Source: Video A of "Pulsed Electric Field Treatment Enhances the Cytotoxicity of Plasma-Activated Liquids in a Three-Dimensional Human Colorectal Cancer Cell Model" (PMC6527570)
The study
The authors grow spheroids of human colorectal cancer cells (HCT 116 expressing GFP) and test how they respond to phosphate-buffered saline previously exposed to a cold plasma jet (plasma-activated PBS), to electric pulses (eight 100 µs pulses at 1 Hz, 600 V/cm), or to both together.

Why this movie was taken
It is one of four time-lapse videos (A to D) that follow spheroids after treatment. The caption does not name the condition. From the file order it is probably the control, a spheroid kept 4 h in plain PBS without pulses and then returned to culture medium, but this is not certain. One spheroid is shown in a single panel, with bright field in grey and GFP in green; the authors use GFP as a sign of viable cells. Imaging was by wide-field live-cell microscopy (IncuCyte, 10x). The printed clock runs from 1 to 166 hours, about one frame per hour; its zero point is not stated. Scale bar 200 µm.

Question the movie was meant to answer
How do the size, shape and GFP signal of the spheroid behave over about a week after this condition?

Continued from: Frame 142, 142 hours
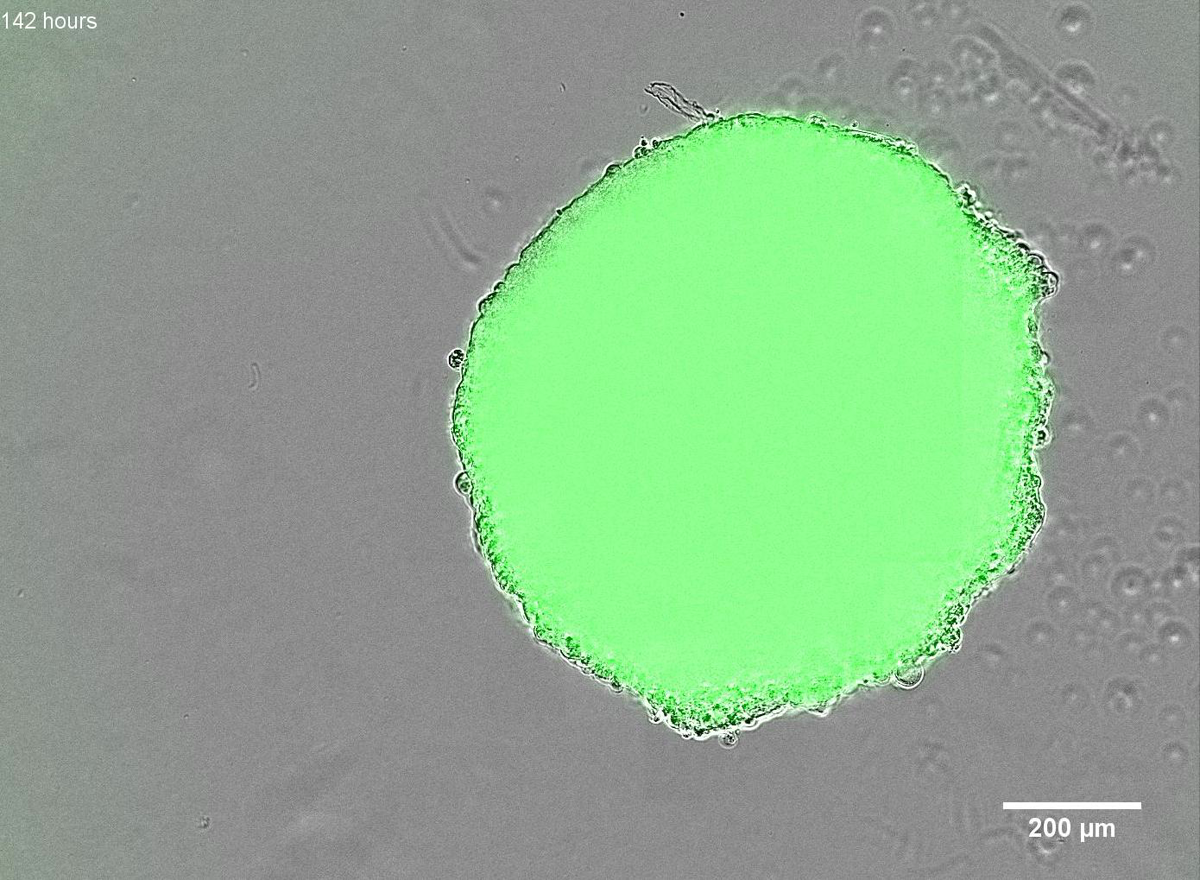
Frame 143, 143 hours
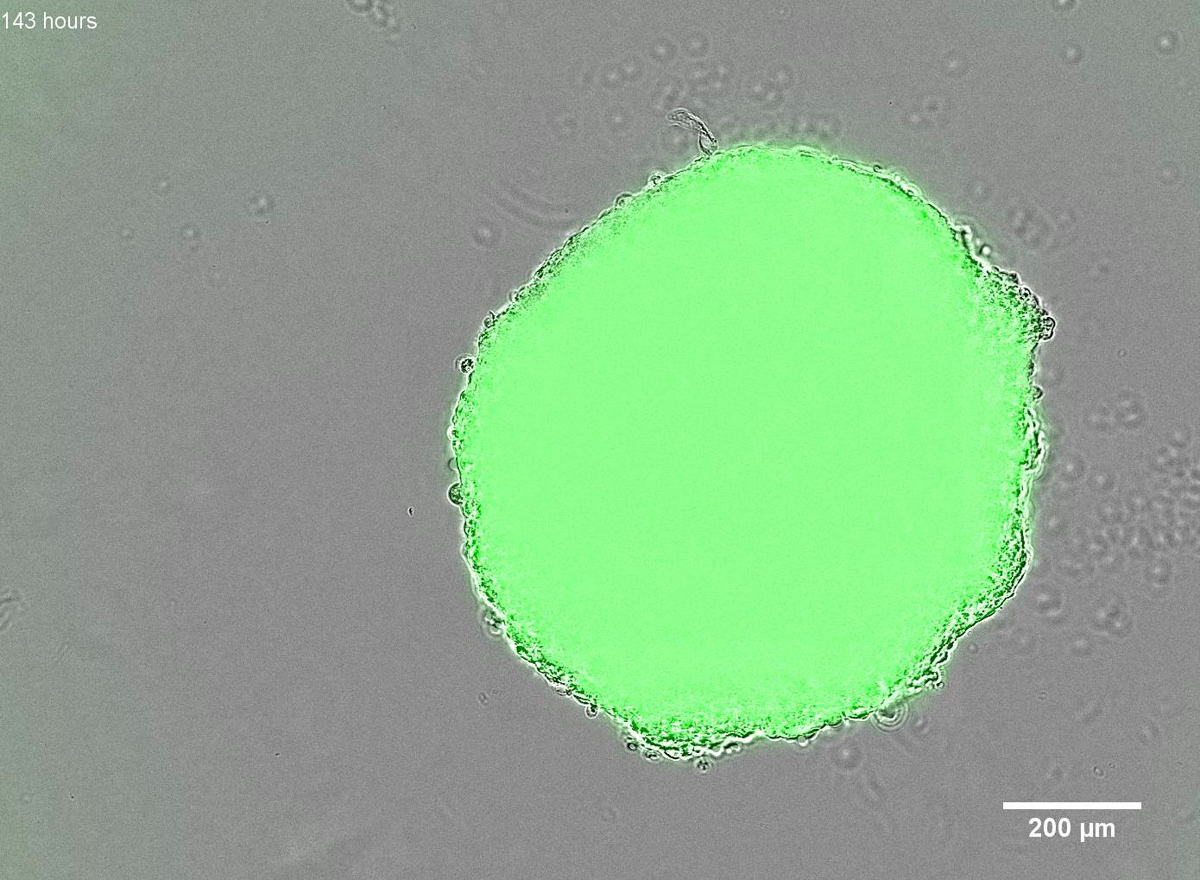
The spheroid is settling after the disturbance and shows no measurable growth, as expected when an hour's gain at the earlier pace is only about 2 µm. It still spans roughly 860–890 µm. This time its surface landmarks can be matched: the granular bulge on the upper-right flank, the two rounded cells on the left flank and the pale, balloon-like body on the lower-right flank all persist. They move together, the bulge furthest, so the mass has turned by only about 3° as well as shifting. That fits a cohesive body lying loosely on the well, coming to rest in fluid that is still moving.

The blurred round bodies nearby regroup independently, so they are probably suspended or loosely settled, and shed cells, debris and bubbles all remain possible. The short filament at the top bends but keeps its attachment point and lacks GFP, so it is probably tethered debris. The rim remains continuous and GFP-positive, with no new burst of shedding, while saturation still hides the core.

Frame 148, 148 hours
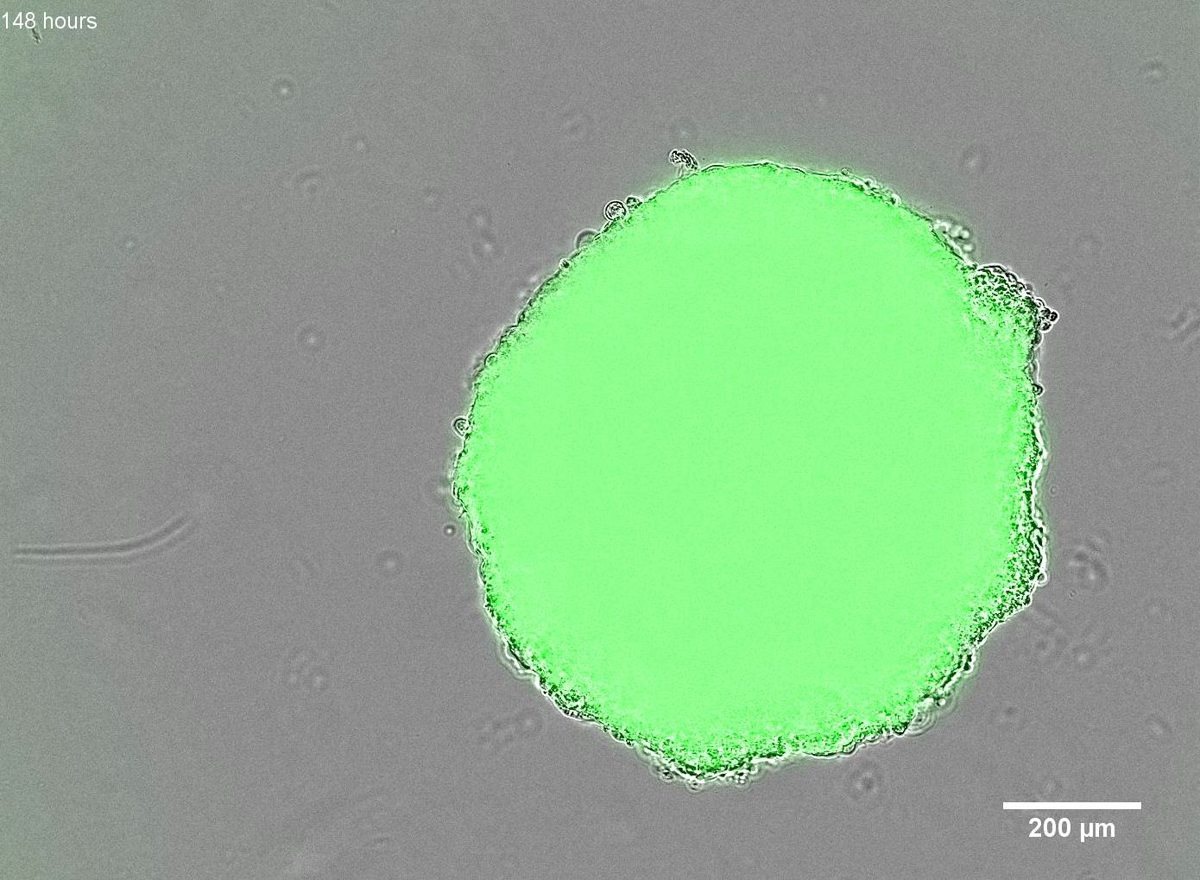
The spheroid rocks on the well as one body while its main local change continues at the granular bulge. The bulge, a rounded left-flank cell and the pale lower-right body all turn in the same sense by about 5–7°, mostly after 146 h, so this is turning rather than separate cell migration. As before, weak attachment and fluid movement could explain it. The spheroid spans about 850–905 µm; the roughly 10 µm of growth expected in 5 h is too close to measurement error to confirm.

The bulge becomes more distinct, with a deeper notch beside it and pale rounded bodies in the notch. Its dim, loosely packed cells may be dying or losing adhesion and heading for detachment, though turning alone could bring it into profile; it has not come off.

The bodies crowded nearby at 143 h have largely dispersed by 145 h, so they were probably mostly suspended, and their number cannot measure shedding. The rim otherwise stays continuous and GFP-positive.

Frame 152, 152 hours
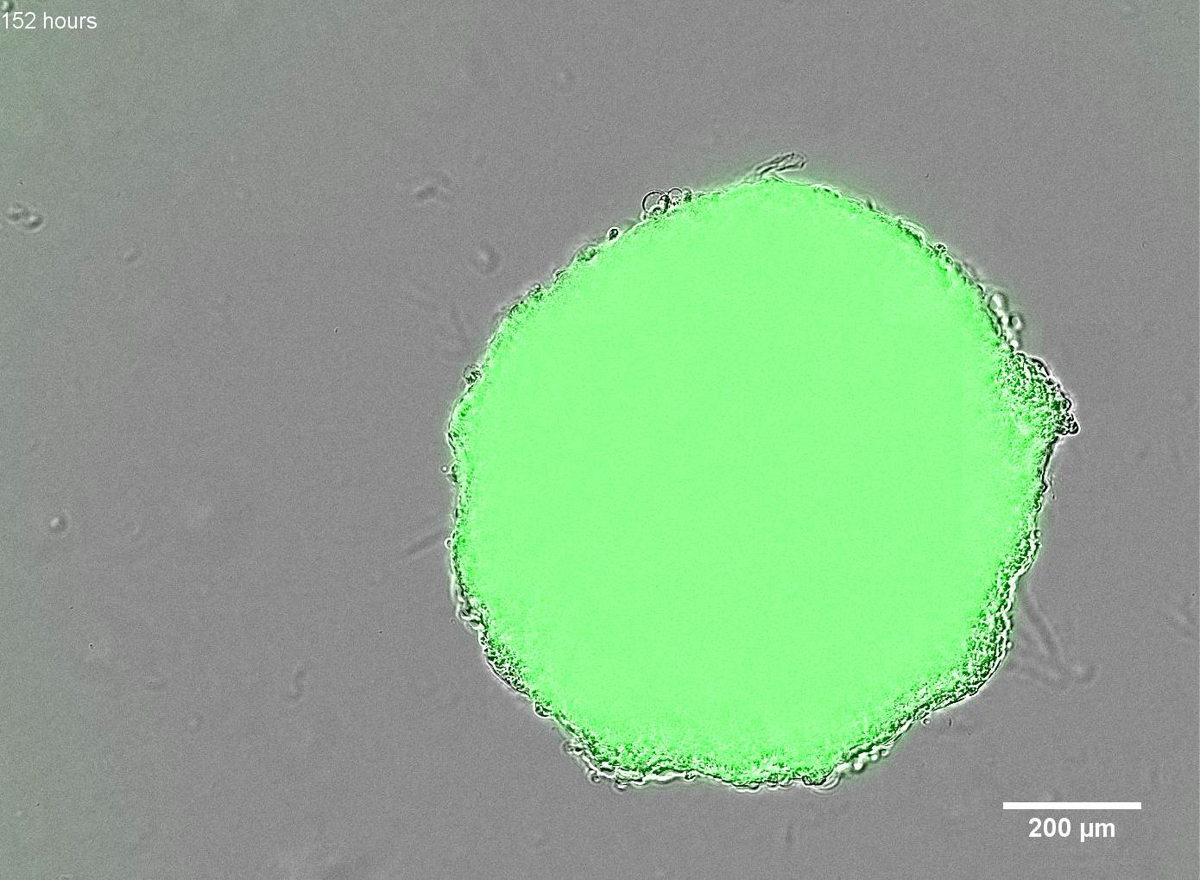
The spheroid holds a nearly fixed position until 151 h, then swings about 15° as one cohesive body within a single hour. The granular bulge, the rounded left-flank cell and the lower-flank corner all turn in the same sense, while fibres nearby shift separately. A brief fluid movement acting on a weakly attached mass would explain this better than cell-driven rotation. The GFP-negative filament at the top travels along, so it is attached to the spheroid itself, at least loosely.

The bulge and the pale bodies in its notch survive the swing, so its cells still hold together and my suggestion that they were heading for detachment is not supported yet. The rounded left-flank cell has persisted since 143 h, far longer than mitosis, so it is probably loosely attached or dying.

At roughly 870–890 µm, the body has widened by only about 5–10 µm in four hours, a slow gain near the limit of measurement, so division at most slightly exceeds loss here. The rim remains continuous and GFP-positive, with no burst of shedding; saturation still hides the core.

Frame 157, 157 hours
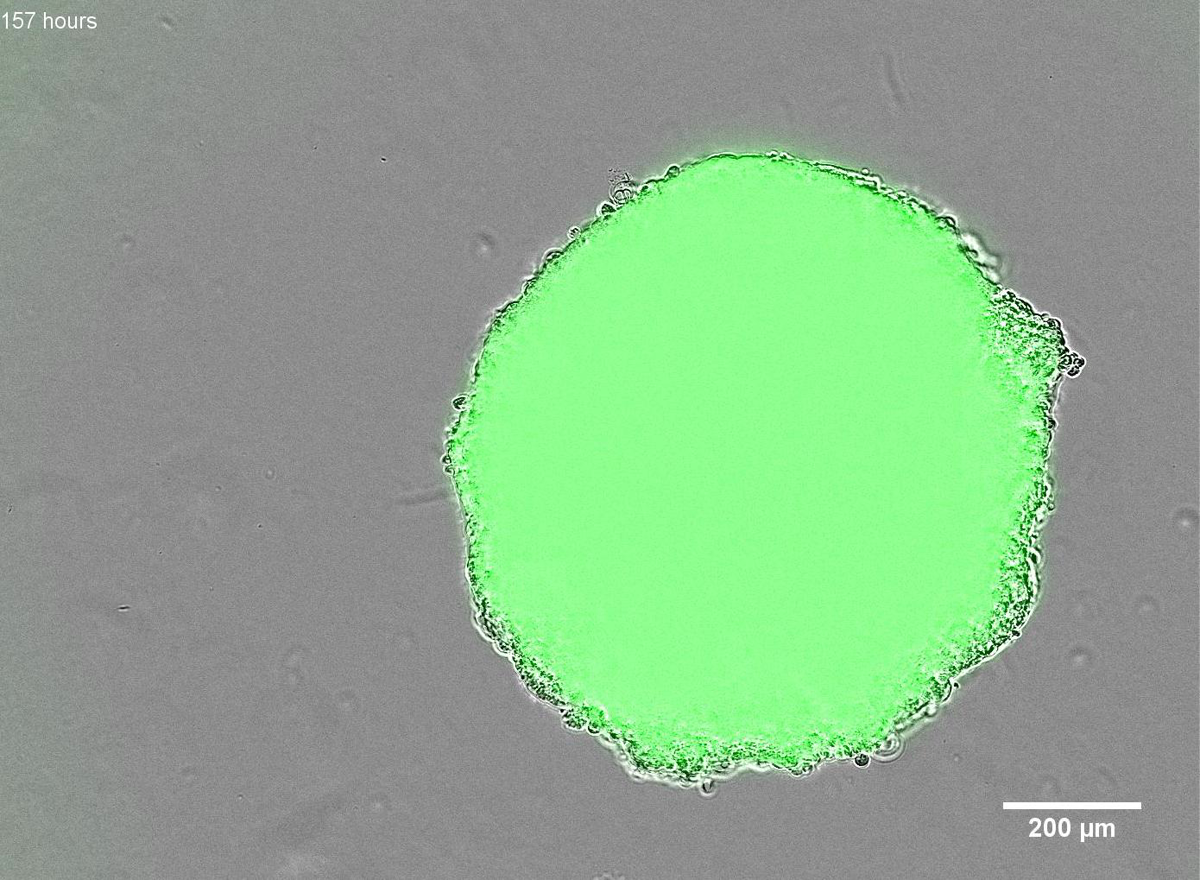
A dying cell is probably breaking up at the surface while the spheroid itself holds together and grows. On the upper flank, two pale, thin-walled bodies, the larger about 40 µm across, lie side by side at 152 h and overlap in one outline at 153–154 h. From 156 h one of them breaks into a beaded ring and then, at 157 h, a speckled cloud, while its neighbour stays whole as a thin-walled sphere. A swollen cell that loses osmotic control and ruptures would look like this, though without a death marker I cannot confirm it.

The whole mass turns again by about 9°, mainly between 153 and 155 h: the granular bulge, the rounded left-flank cell and the lower corner share one sense of rotation, opposite to the last swing. The bulge keeps its cluster of cells at the tip, so there is still no detachment. The filament's base moves along the surface relative to the pale bodies, and it is out of view by 157 h, so it is not firmly fixed.

The body widens by about 10 µm in five hours, to roughly 880–915 µm. Its shortest and longest diameters both increase, so turning alone does not explain this, and division again clearly outpaces loss. The rim remains GFP-positive with little visible shedding.

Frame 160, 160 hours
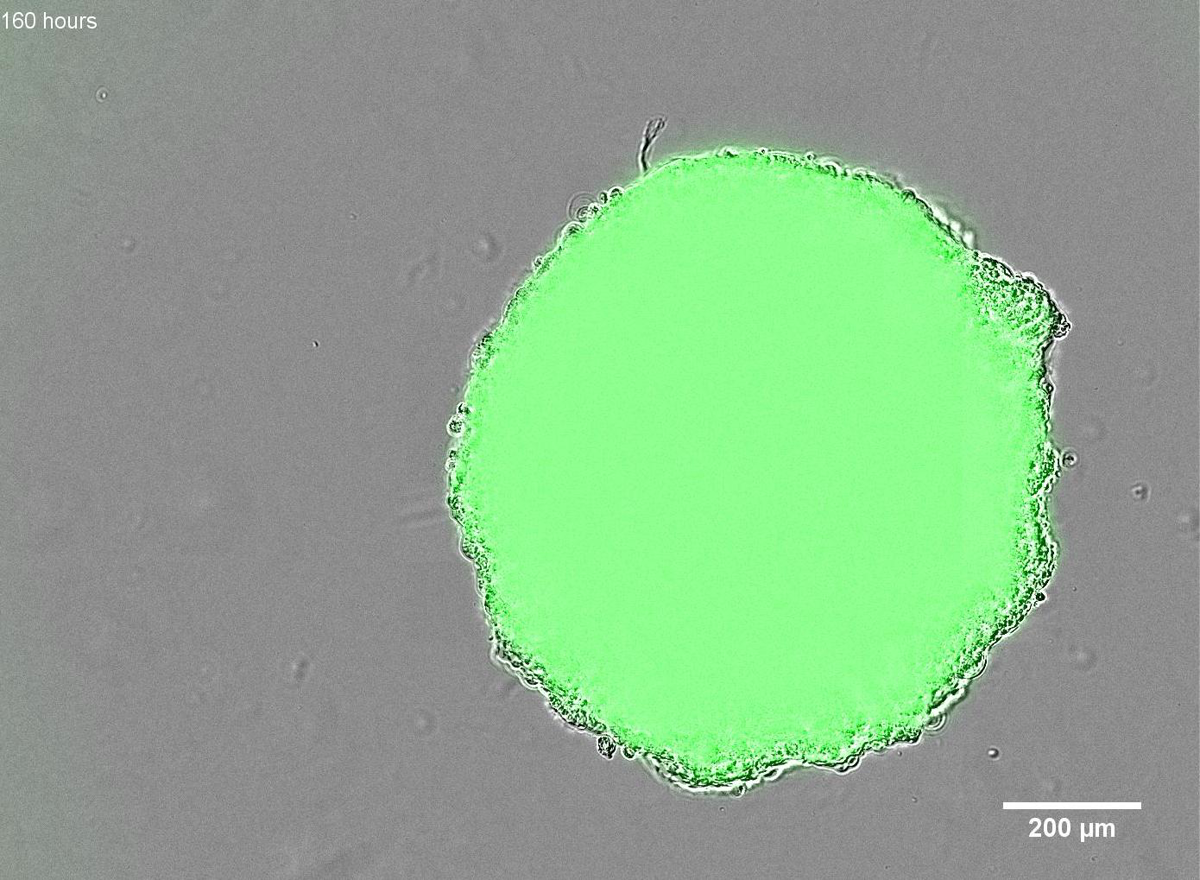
The spheroid stays cohesive, keeps growing and turns slowly, while cell remnants clear from its surface. The granular bulge, the rounded left-flank cell and the lower corner all turn in one sense by about 7°, this time in even hourly steps rather than one swing. A loosely resting mass nudged by weak flow could do this, as could uneven growth.

The fragment cloud on the upper flank thins at 158 h and is gone by 159 h, carried off or out of focus. The pale, thin-walled sphere beside it remains through 160 h; it is the neighbour that was already there rather than a remnant of the broken cell, and may itself be a swollen, dying cell. The cells at the bulge's tip now project less, through packing or loss of a few; the bulge itself stays attached.

The GFP-negative filament reappears near the top from 158 h, so its absence at 157 h did not prove detachment. The body spans roughly 880–935 µm, having gained about 7–9 µm in three hours; this is a small step, but it continues the rise since 152 h. The rim remains GFP-positive, with few free bodies nearby.

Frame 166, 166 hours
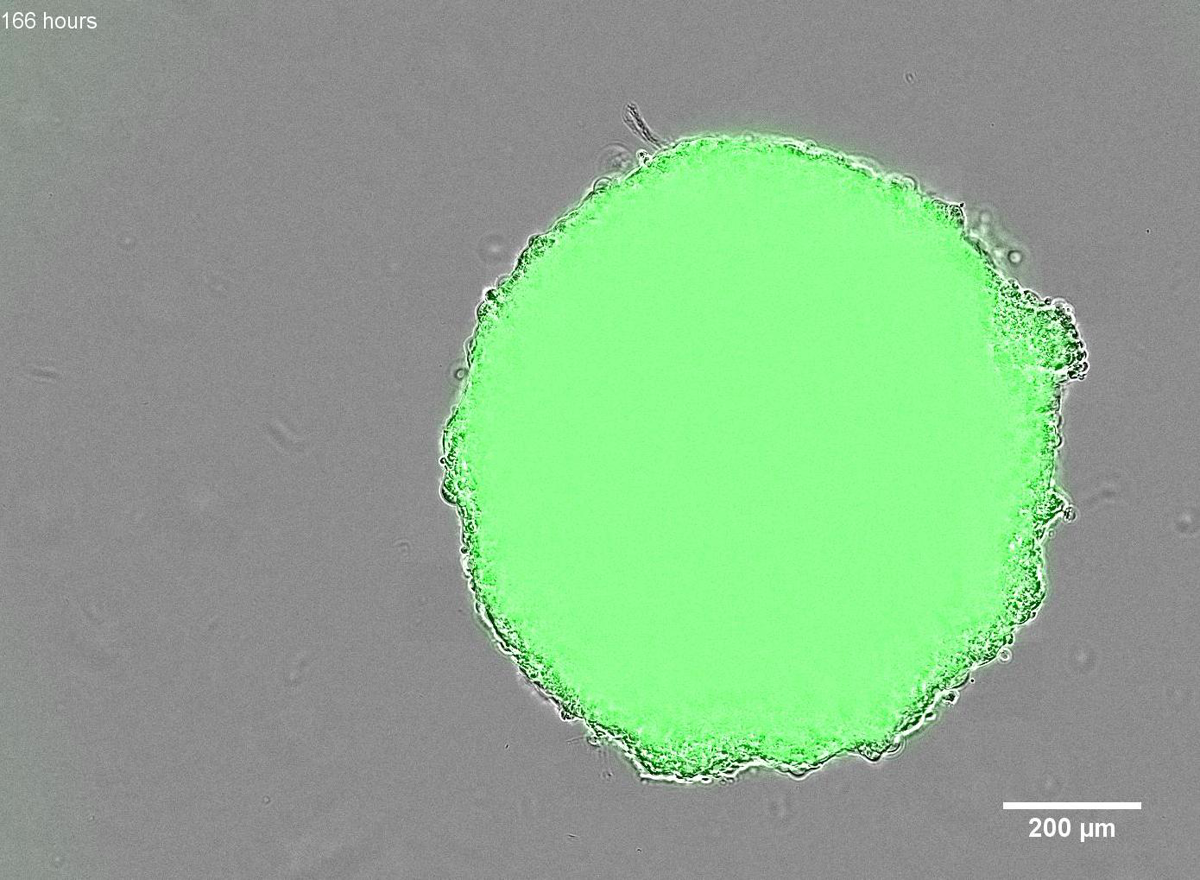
Division has outpaced cell loss over the week, and the spheroid is still growing at the end. It spans about 900–940 µm, against roughly 550 µm at 1 h. At constant shape that is four to five times the volume, only about two doublings, where HCT 116 doubles in about 19 h when well fed (PMC6218095), so most cells are probably quiescent or balanced by death. Its diameter has risen by more than 2 µm per hour since 152 h, faster than in the last day before 141 h. Fresh nutrients from the probable medium change could have revived division near the rim, though a change of tilt could add to the gain.

The body drifts back a few degrees until 163 h, then swings about 10° the other way between 164 and 165 h, carrying the bulge and the flank cells together. The upper pale sphere fades to blurred rings after 160 h, so whether it survives whole is uncertain. The bulge's dark, rounded tip cells thin out by 163 h and crowd the tip again by 165–166 h, while the pale bodies in its notch persist. These could be loosened or dying cells trapped there, but the bulge has not detached.

GFP still fills the rim, consistent with viable outer cells; saturation leaves the core unknown.

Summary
HCT 116 carcinoma cells adhere into an avascular, tumour-like mass supplied only by diffusion, so its size reflects division, probably near the rim, against death and shedding. At 1 h it was compact and about 550 µm wide, and it hardly changed until 4 h. After a probable change from PBS into medium at 4–5 h it dilated, to about 650–670 µm at 7–8 h, and its surface cells loosened. From 8 to about 12 h it narrowed again and by 14 h it was smooth, fitting restored adhesion and surface tension, although some loss of loose cells is possible. Growth, tentative at 17 h, was clear by 34 h. Diameter rose by about 3 µm per hour at first, 2–2.5 from 34 to 120 h and 1–1.5 by 141 h. After a second probable medium change at 141–142 h it rose slowly, then by more than 2 µm per hour from 152 h, ending at 900–940 µm, four to five times the starting volume at constant shape. The rim stayed cohesive and GFP-positive, while rounded or balloon-like cells, probably dying or weakly attached, came and went. From at least 105 h the mass repeatedly rocked and turned as one body.

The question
The spheroid survived and grew for a week after a brief dilation, loosening and recovery. Size and shape are answered clearly for this one spheroid: 1, 7, 9, 14, 34, 89, 120, 141 and 166 h show a compact sphere dilating, loosening, rounding up, enlarging and becoming slightly uneven with a bulge. GFP is answered partly: it persists and fills the rim, consistent with viable outer cells, but saturation hides modest changes and the core.

The companion videos give this meaning. In Videos C and D the outer cells fall away and GFP fades within hours of the change at 4–5 h, leaving a small regrowing core in C and no visible GFP in D. Video B behaves like this one but grows less and looks rougher. This spheroid therefore resists or escapes treatment; it is probably the control, but pulses alone cannot be excluded from the images.

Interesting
The mass dilated and then recompacted (5–12 h), with no loss of GFP. Video B did the same, so a shared step is likely, such as 4 h in PBS without calcium (used by the same group, PMC7140060) followed by rinsing. Sure of the sequence, unsure of cause. Test by comparing PBS with and without calcium, or with and without glucose, imaging E-cadherin and a death dye.

Growth slowed over several days and sped up some 10 h after the probable medium change at 141–142 h; Video B also sped up. Depleted medium could have limited division, and in other spheroids less glucose thins the viable rim (PMC2001348). Yet HCT 116 spheroids left without added glucose slowed only slightly until about day 10 (PMC6218095), and tilt may contribute, so confidence is moderate to low. With a doubling time near 20 h and little loss, the measured rates would need an actively dividing shell only about 20–50 µm thick. Test with EdU, a hypoxia probe and glucose readings before and after refeeding, measuring height too.

A granular bulge seen from 142–143 h persists to 166 h and retains GFP inside it, so I lean less toward a purely dying clump: it may be a bud of live cells carrying loose or dying cells at its tip. It could be the earlier mound turned into a new position. Low confidence; test with death and proliferation markers in unsaturated light-sheet imaging.

